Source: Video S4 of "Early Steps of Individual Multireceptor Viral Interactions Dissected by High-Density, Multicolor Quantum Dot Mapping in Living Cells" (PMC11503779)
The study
The authors label several membrane components of living human immature dendritic cells, grown from blood monocytes of healthy donors, with quantum dots of different colours. They localise single dots over time to study these proteins and their part in the capture of virus-like particles.

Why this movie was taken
It is the three-colour example of the raw recordings from which localisation maps are built. It overlays three single-channel videos in one panel. Yellow is the receptor DC-SIGN (QD655) and magenta is the transmembrane protein CD44 (QD705), both labelled through single-chain antibodies; cyan is added recombinant human galectin-9 (Gal-9, QD605). Labelling is dense (30 nM), but individual dots should still be resolved as spots. No virus channel is shown. Imaging is by TIRF, which favours the membrane next to the glass, at 30 frames per second for a stated 90 s; the file may contain repeated frames. No clock is printed. Scale bar 10 µm.

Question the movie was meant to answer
How are the three proteins distributed on the membrane of a living dendritic cell, and how do they move over time?

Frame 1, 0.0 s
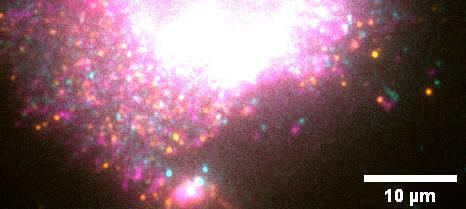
An immature dendritic cell samples its surroundings with a membrane rich in glycan-binding proteins, and three of them are tracked here. DC-SIGN is a tetrameric lectin that, in other work, forms nanoclusters and can link sideways to CD44 through galectins (PMC5532264). CD44 binds hyaluronan outside the cell and can tether to the cortical skeleton through ERM proteins or ankyrin, so it may act as a picket that hinders its neighbours (PMC7548125). Galectin-9 has no membrane anchor: it holds on through surface glycans, and in dendritic cells it interacts with CD44 (PMC12456409). The recording asks whether these proteins share territory and how each moves, before any virus is considered.

The cell is already spread, with a thin lamella extending from its thick body and tapering to a bright tip. The lamella carries many spots of all three, without large single-protein domains. The galectin-9 image lies about 1.2-1.4 µm from the other two, in one constant direction, so its overlaps in this panel are not real. Once the images are aligned, CD44 and galectin-9 spots coincide more often than chance, which at this resolution does not show binding. The body is overexposed in the overlay and says nothing about co-clustering. One frame cannot reveal mobility.

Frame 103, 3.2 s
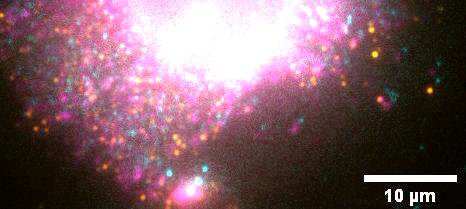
All three proteins are mobile within the lamella, but nearly frozen along the cell's lower margin and tip and on the rim beyond the body. Inside the lamella, DC-SIGN and galectin-9 lose most of their starting pattern within 3 s and CD44 about half of it. At the margin, tip and far rim all three patterns are largely intact. Adhesion, dense actin or contact with the glass could hold the edge populations. Because the lamella's outline holds too, the interior proteins move within the membrane rather than being carried by an advancing edge.

Near the lamella's tapering end, one bright DC-SIGN spot lengthens at about 0.6 s and separates by 1.8 s, so it was two dots closer than the resolution limit. One stays while the other moves toward the tip, where a third dot was already present about 1.5 µm away, and the three form a loose group.

A CD44 patch at the outer margin and two galectin-9 spots beside the bright tip stay put; dots stuck to glass could look the same as anchored ones. At this density few interior paths can be followed by eye.

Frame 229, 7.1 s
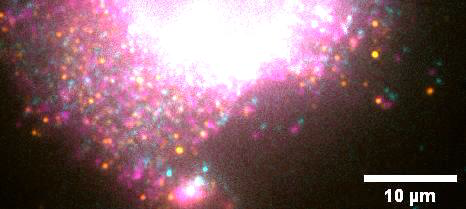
Two DC-SIGN dots meet near the lamella's tapering end and stay together for about a second, whereas a third stays apart. The middle dot of the group travels just under 1 µm toward the lowest one and overlaps it from about 6.0 s as a single bright spot. The uppermost dot keeps its place about 1.4 µm away. So the bright spot is two dots within the resolution limit, at a different site from the bright spot at the start, and not the whole group contracting. Brief binding, a small shared corral or a chance meeting of two diffusing molecules could all do this.

Another DC-SIGN spot, beside the cell body, moves little while its neighbours rearrange. Beyond the dense margin, one DC-SIGN spot wanders by about 0.7 µm while a bright one just below it stays fixed. The wandering one is therefore probably on thin membrane, not stuck to glass as first suggested for such spots.

The marginal CD44 patch and the two galectin-9 spots near the tip remain put. The lamella's outline holds.

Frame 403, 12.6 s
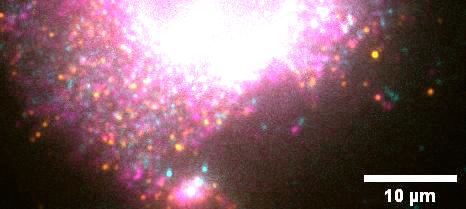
The two overlapping DC-SIGN dots part and meet again within one small territory. Near the lamella's tapering end their shared spot lengthens at 9 s, the dots are about 0.6 µm apart at 10.2 s, and they overlap again from 11.4 s. The uppermost dot of the group remains separate, just over 1 µm away. A corral or repeated weak binding could keep a pair together, but slow diffusion of two close neighbours produces excursions of this size within seconds, so confinement is not shown.

Other DC-SIGN spots differ in mobility. One beside the cell body creeps less than 1 µm in 5.5 s, whereas the wanderer beyond the dense margin moves nearly 1 µm toward the cell. Its bright neighbour stays fixed, so stage drift is not the cause; diffusion or inward membrane flow could be.

A bright galectin-9 dot in the lamella persists throughout and shifts only about 0.6 µm, probably slowed by surface glycans. Labels that seem to mix with it belong to molecules over 1 µm away, because the galectin-9 image is displaced, and no partner of either kind stands out at its true position. Galectin-9 by the tip remains fixed.

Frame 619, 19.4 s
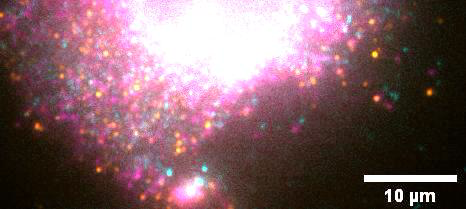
DC-SIGN near the lamella's tapering end now sits as three separate molecules that stay near one another without merging for long. The overlapping pair opens by about 13.2 s and, with the neighbour just above, forms a short column roughly 1.6-1.8 µm long that persists to 19.4 s, its lower two dots briefly touching and parting. A single nanocluster would be too small to give such gaps; a loose corral, shared attachment sites or slowly diffusing neighbours all fit.

Two DC-SIGN spots nearer the cell body each stay within about 0.5 µm, which slow diffusion also allows. The wanderer beyond the margin, if it is the same dot, is now nearly 1 µm away from its 12.6 s position, farther from the cell, which favours random diffusion over steady inward flow.

The bright galectin-9 dot in the lamella stays within about 0.5 µm for the whole interval, never fully dimming, so it was already held rather than newly caught. A second galectin-9 site nearer the outer side also stays occupied. Surface glycans could retain both. Galectin-9 by the tip remains fixed.

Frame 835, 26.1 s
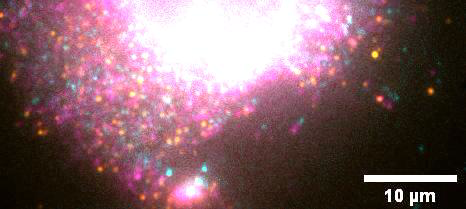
DC-SIGN molecules that lie close together move separately, so they are not one cluster. Near the lamella's tapering end, the lowest dot of the column pulls away until, at 22.7 s, it lies about 1.5 µm from its nearest partner. It then moves toward the body and by 26.1 s is within 1 µm of one again, although dots could have swapped identity. Loose barriers or nearby binding sites could keep them in range, and so could slow diffusion alone.

The wanderer beyond the margin stays within a few tenths of a micrometre until about 23.0 s, then moves roughly 1.1 µm outward by 25.0 s. This fits brief trapping followed by release, or simply uneven random steps, while its bright neighbour stays fixed.

The galectin-9 dot in the lamella is still present and stays within about 0.4 µm. It also accounts for the spot that appears to mix labels from 22.7 s: neither DC-SIGN nor CD44 is clearly present at its aligned position. Its persistence suggests retention on surface glycans. Galectin-9 by the tip stays fixed.

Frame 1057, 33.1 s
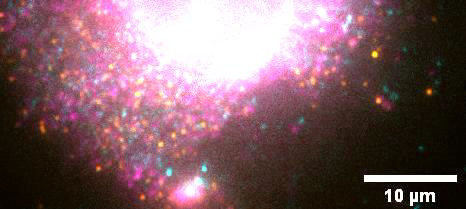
A galectin-9 dot in the lamella outlasts the rearrangement around it. It stays within about 0.4 µm from 26.1 to 33.1 s, changing brightness but never going dark, while the DC-SIGN and CD44 spots around it change. The apparent mixing of labels on it comes and goes only because unrelated molecules pass through its displaced image, so it says nothing about how long crosslinks last. Retention by several glycan contacts would explain its slow movement.

DC-SIGN again mixes travel and pauses. The lowest dot of the column near the tapering end drifts about 1 µm outward, ending roughly 1.5 µm from its nearest partner. Nearer the body, a bright DC-SIGN spot shifts about 0.5 µm by 29.6 s, then barely moves. The wanderer moves about 0.9 µm toward the cell by 27.3 s, after which its identity is uncertain; its bright neighbour stays fixed.

A CD44 patch at the lamella's outer side brightens around 29.6 s and stays roughly within 0.5 µm to 33.1 s. It can be followed back more than 20 s, which suggests local retention, perhaps by cortical actin.

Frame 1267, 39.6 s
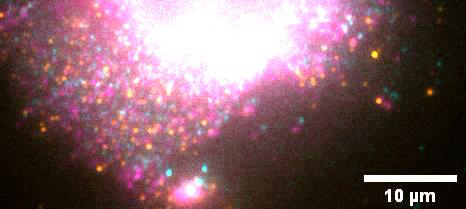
DC-SIGN molecules that had kept close company now part. Near the lamella's tapering end, the lowest dot of the former column closes to about 1.3 µm from its nearest partner at 36.4 s, then moves toward the lamella's outer side and ends nearly 3 µm away. The partner stays within roughly 0.5 µm throughout, so the membrane did not carry both along. Two molecules diffusing independently would do this; one may also be bound or trapped while the other is free.

A bright DC-SIGN spot nearer the body shifts slowly outward by about 0.9 µm, while another at the lamella's lower outer edge makes a half-micrometre excursion and returns.

The CD44 patch at the outer side dims at times but can be followed through the interval as one moving spot, so its fading was blinking or a weak signal rather than loss. The galectin-9 dot in the lamella also persists, shifting about 0.5 µm. Both therefore look retained for tens of seconds, CD44 probably by the cortex and galectin-9 by glycans. Galectin-9 by the tip stays fixed.

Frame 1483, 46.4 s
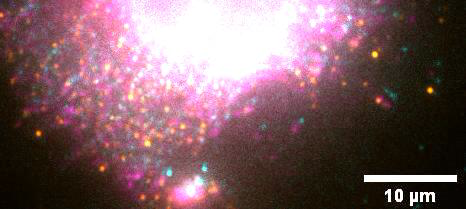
DC-SIGN shows two behaviours at once: some molecules stay confined while others wander along the cell's margin. Two bright DC-SIGN spots between the outer lamella and the body each stay within about 0.3 µm for nearly 7 s. They have remained within roughly 1-1.5 µm of the same places since about 20 s, longer than typical lamellar DC-SIGN does, so they are probably trapped; their brightness suggests several dots on a cluster or an internalised vesicle. At the outer margin, a DC-SIGN signal shifts about 0.5 µm outward. It resolves into two touching dots from about 44 s, so a second molecule, and not only travel, changes its shape.

A CD44 patch about 4 µm away stays within roughly 0.5 µm, as it would if the cortex held it, so the whole lamella did not advance.

The galectin-9 that looks alternately compact and streaked at the outer lamella belongs to a site that has carried one or two dots almost continuously since the start. Their blinking and small movements explain the changing shape better than new capture, and the DC-SIGN beside it in the panel is really over 1 µm away. Galectin-9 by the tip remains fixed.

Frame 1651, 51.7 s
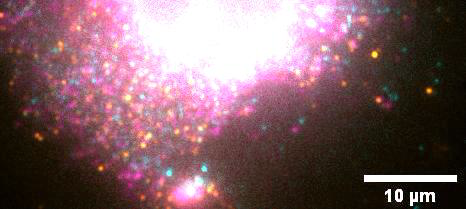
The DC-SIGN signal at the outer margin opens clearly into two dots that stay close together. It is compact at 47.3 s, splits by 48.2 s, widens to about 0.9-1.0 µm at 49.9 s, then closes to roughly 0.4 µm. A shared loose corral could allow this, but two slow neighbours on free paths would look the same.

A bright DC-SIGN spot in the lower lamella also opens, draws in and ends as two dots about 1.2 µm apart, whereas one nearer the body stays within about 0.3 µm. Local barriers or binding partners probably differ between these sites.

Galectin-9 at the outer-lamella site stays in place while its brightness fluctuates. Because this site has been occupied from the start, the change is blinking or exchange between neighbouring dots rather than a capture lasting a few seconds. The separate galectin-9 dot farther in stays within about 0.3 µm. The outer CD44 patch keeps its place as well, dimming without being lost. Galectin-9 by the tip remains fixed.

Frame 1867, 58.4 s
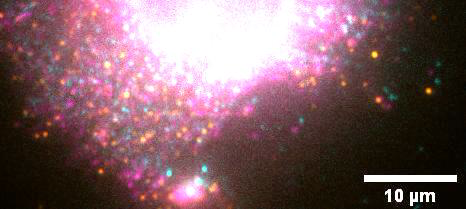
DC-SIGN keeps mixing tight retention with looser company. At the outer margin, its two neighbouring dots overlap at 55.1 s, separate again and reach about 0.9 µm at 58.4 s. This repeats their earlier opening and closing, so a loose shared territory is possible, but slowly diffusing neighbours re-encounter one another in the same way, and dots could have swapped or blinked. Nearer the body, two bright DC-SIGN spots each stay within about 0.3-0.4 µm throughout, probably trapped by the cortex or binding partners. In the lower lamella, the lower dot of the pair holds until 55.1 s, then moves about 0.8 µm toward the body.

Galectin-9 also differs from place to place. One diffuse signal shifts nearly 1 µm between 55.1 and 58.4 s, which may be an exchange between two dots, while the persistent dot in the lamella stays within roughly 0.3 µm. The outer-lamella CD44 patch dims at 55.1 s but remains in place, so weak signal or blinking of a retained molecule fits better than dispersal. Galectin-9 by the tip remains fixed.

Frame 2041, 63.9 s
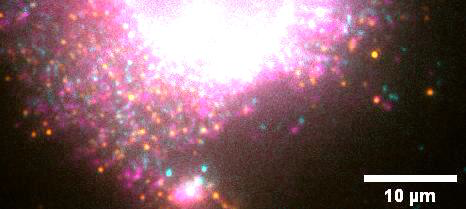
DC-SIGN neighbours separate and new ones pass close by. The marginal pair, about 0.9 µm apart at 58.4 s, separates to roughly 1.5 µm by 62.1 s and 1.6 µm by 63.9 s, as independent diffusion would do and as a tight corral would not. A third DC-SIGN dot approaches the inner one to within about 0.6 µm at 62.1 s, then lies over 1 µm away a second later, suggesting a passing encounter rather than lasting binding, though identities could have swapped.

In the lower lamella, a bright DC-SIGN spot moves about 0.9 µm toward the tip by 62.1 s, then holds. Of the two retained spots nearer the body, one stays within about 0.5 µm; the other barely moves until 62.1 s, then shifts about 0.5 µm, as if its trap loosened.

The persistent galectin-9 dot in the lamella stays within about 0.3 µm and never disappears, so changes in its sharpness are not capture events. The outer CD44 patch also remains, within about 0.5 µm, though it becomes hard to see in the crowded overlay. Galectin-9 by the tip remains fixed.

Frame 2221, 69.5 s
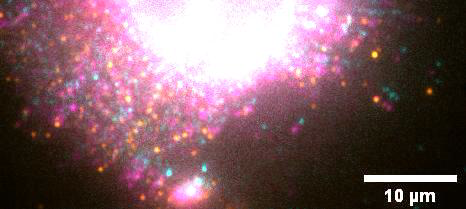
DC-SIGN at the outer margin goes from holding to moving, and its former neighbour does not follow. The inner dot stays within about 0.3 µm until 66.7 s, though it looks double from 65.3 s as a third dot overlaps it. A bright dot then moves about 1.2 µm toward the body while a dimmer one appears near the vacated site. The outer dot keeps its place but dims, leaving it about 2.7 µm from the traveller. Release from a brief trap fits, as could chance diffusion, and the overlap makes identities uncertain.

CD44 and galectin-9 coincide at an outer-lamella site: aligned, a brightening CD44 spot and a galectin-9 dot lie at the same place to within about 0.2 µm at 69.5 s. Galectin-9 may be binding glycans on or near CD44, as its known interaction with CD44 in dendritic cells would predict (PMC12456409), but coincidence alone does not prove it.

The persistent galectin-9 dot between the outer lamella and the body stays within about 0.3 µm, consistent with glycan anchoring on the cell. The two retained DC-SIGN spots nearby make excursions of about 0.7 µm.

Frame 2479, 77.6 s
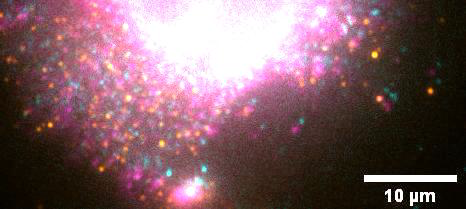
CD44 and galectin-9 at the outer-lamella site stay together: aligned, one spot of each remains within about 0.2 µm of the other until at least 76 s, while a second galectin-9 dot lies less than 1 µm away. Shared glycans or a common tether would explain such lasting coincidence better than a passing encounter, although signal from one dot in both channels is not fully excluded.

DC-SIGN at the outer margin moves in stops and starts: the molecule that had moved inward stays within about 0.4 µm until 72.2 s, then shifts about 0.9 µm outward by 76.3 s and pauses. The nearby CD44 patch stays within roughly 0.4 µm, so this part of the membrane did not carry both along. The two retained DC-SIGN spots nearer the body stay within about 0.5 µm.

The galectin-9 dot between the outer lamella and body dims and moves about 0.8 µm in one unbroken path, so it slipped and was not replaced. Its hold on the surface is therefore firm but not permanent. Galectin-9 by the tip stays fixed.

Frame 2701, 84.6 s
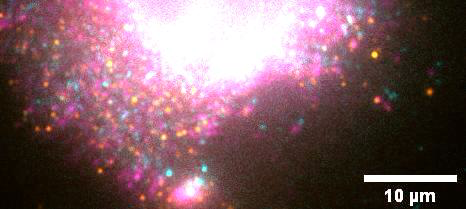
DC-SIGN neighbours at the outer margin close up again, and a third joins them briefly. Two dots about 1.2-1.4 µm apart come within roughly 0.6 µm at 79.9 s and again at 82.2 s, then separate to over 1 µm. Between about 80.6 and 81.5 s a third dot is also present within 1 µm, so the closing and opening involves at least three molecules whose identities cannot be kept apart. Repeated chance encounters in a thin strip of membrane fit this as well as a loose shared territory.

Of two bright DC-SIGN spots nearer the body, one stays within about 0.3 µm, while the other holds until 81.1 s, then shifts roughly 0.8 µm inward by 83.4 s. In the lower lamella, another moves about 0.9 µm toward the body by 82.2 s and then holds. Independent movement like this rules out transport of the whole membrane.

The persistent galectin-9 dot between the margin and body brightens but stays within about 0.5 µm, probably held by glycans. A CD44 patch nearer the margin stays within about 0.5 µm, and galectin-9 by the tip remains fixed.

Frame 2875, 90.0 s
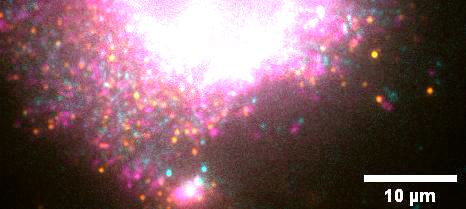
The lamella ends as it began: no large domain of any one protein, mobile molecules inside and fixed ones along the lower margin, tip and far rim. The galectin-9 dot between the margin and body stays within about 0.2 µm, and it is the same dot that has lasted from the first frame, about 1.8 µm from where it started. Labels that seem to join it at 88.2 s are an overlap with its displaced image. Multiple glycan contacts could hold a dot this long without stopping it completely.

At the lower margin, a patch mixing CD44 and DC-SIGN signal persists from about 85.5 s; the two signals lie roughly 0.5 µm apart, close neighbours rather than one site.

Of the two retained DC-SIGN spots near the body, one shifts about 0.5 µm by 85.5 s and then holds, while the other stays within roughly 0.5 µm. The marginal pair does not close: it stays about 1.4-2.0 µm apart while a new DC-SIGN dot comes to within 0.7 µm of the inner one. In the lower lamella, a compact DC-SIGN signal at 88.2-89.1 s becomes two dots about 1 µm apart. Galectin-9 by the tip never moved, so attachment there, to cell or glass, outlasted the recording.

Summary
The dendritic cell displays DC-SIGN, CD44 and glycan-bound galectin-9 on a thin lamella whose outline holds for 90 s. No protein forms a large domain. Mobility depends on place: inside the lamella all three patterns are almost completely renewed within 30 s, while along the lower margin, tip and far rim they are largely unchanged after 70 s.

Inside the lamella, DC-SIGN typically diffuses at about 0.02 µm²/s, CD44 and galectin-9 slightly slower. Near the tapering end, one DC-SIGN spot separated into two dots that met a third, overlapped and parted (0-13 s), formed a short column (19.4 s) and dispersed by 39.6 s. At the outer margin a pair opened and closed (47-58 s), parted to about 2.7 µm by 69.5 s, and dots there met again at 79.9 and 82.2 s. Random diffusion gives excursions of this size, so most pauses need no trap. Stronger cases of retention are two bright DC-SIGN spots near the body, a CD44 spot followed from 5 s to the end within about 0.9 µm, and a galectin-9 dot followed for all 90 s, only 1.8 µm from its start.

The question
The movie answers partly. For distribution, all three are scattered over the lamella (0.0, 46.4, 90.0 s), but the overlay misleads: the galectin-9 image is displaced by 1.2-1.4 µm. Aligned from the single-channel recordings of this cell, about 24% of lamellar CD44 tracks have a co-moving galectin-9 dot for 2 s or more, 10% of DC-SIGN tracks a CD44 and 13% a galectin-9, against 1-2% by chance. This suggests shared units, in line with galectin-9-CD44 interaction in other work (PMC12456409), though granules glowing in several channels or light leaking between them are not fully excluded. For movement, interior molecules diffuse slowly and unevenly; edge molecules stay fixed. True confinement and binding cannot be judged by eye, because density, blinking and swapped identities break the tracks. Isolated fixed dots outside the cell are probably on glass.

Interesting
1. Galectin-9 lies 1.2-1.4 µm from its partners in one constant direction, among moving lamellar dots as well as outside the cell, so the cause is channel misregistration and overlaps with galectin-9 in the panel should be ignored. High confidence. After alignment, a CD44 spot and a galectin-9 dot stay within about 0.2 µm at one outer-lamella site from 70 to 76 s. Test with multicolour beads and single-label controls.

2. The edge is frozen while the interior flows. About 60% of fixed CD44 spots have a fixed galectin-9 partner after alignment, against 5% by chance, and many also carry DC-SIGN. Adhesion sites or actin may hold all three, or multi-label debris may sit on the glass. High confidence in the pattern, low in the cause. Compare edge and interior tracks with actin disruption and cell-free controls.

3. Two galectin-9 spots beside the tip move less than 0.1 µm and never go dark, unlike single quantum dots, which blink. They are probably aggregates or several dots at one site, on cell or glass. High confidence in immobility, moderate in aggregation. Add lactose to release lectin binding, and image galectin-9 dots on bare glass.

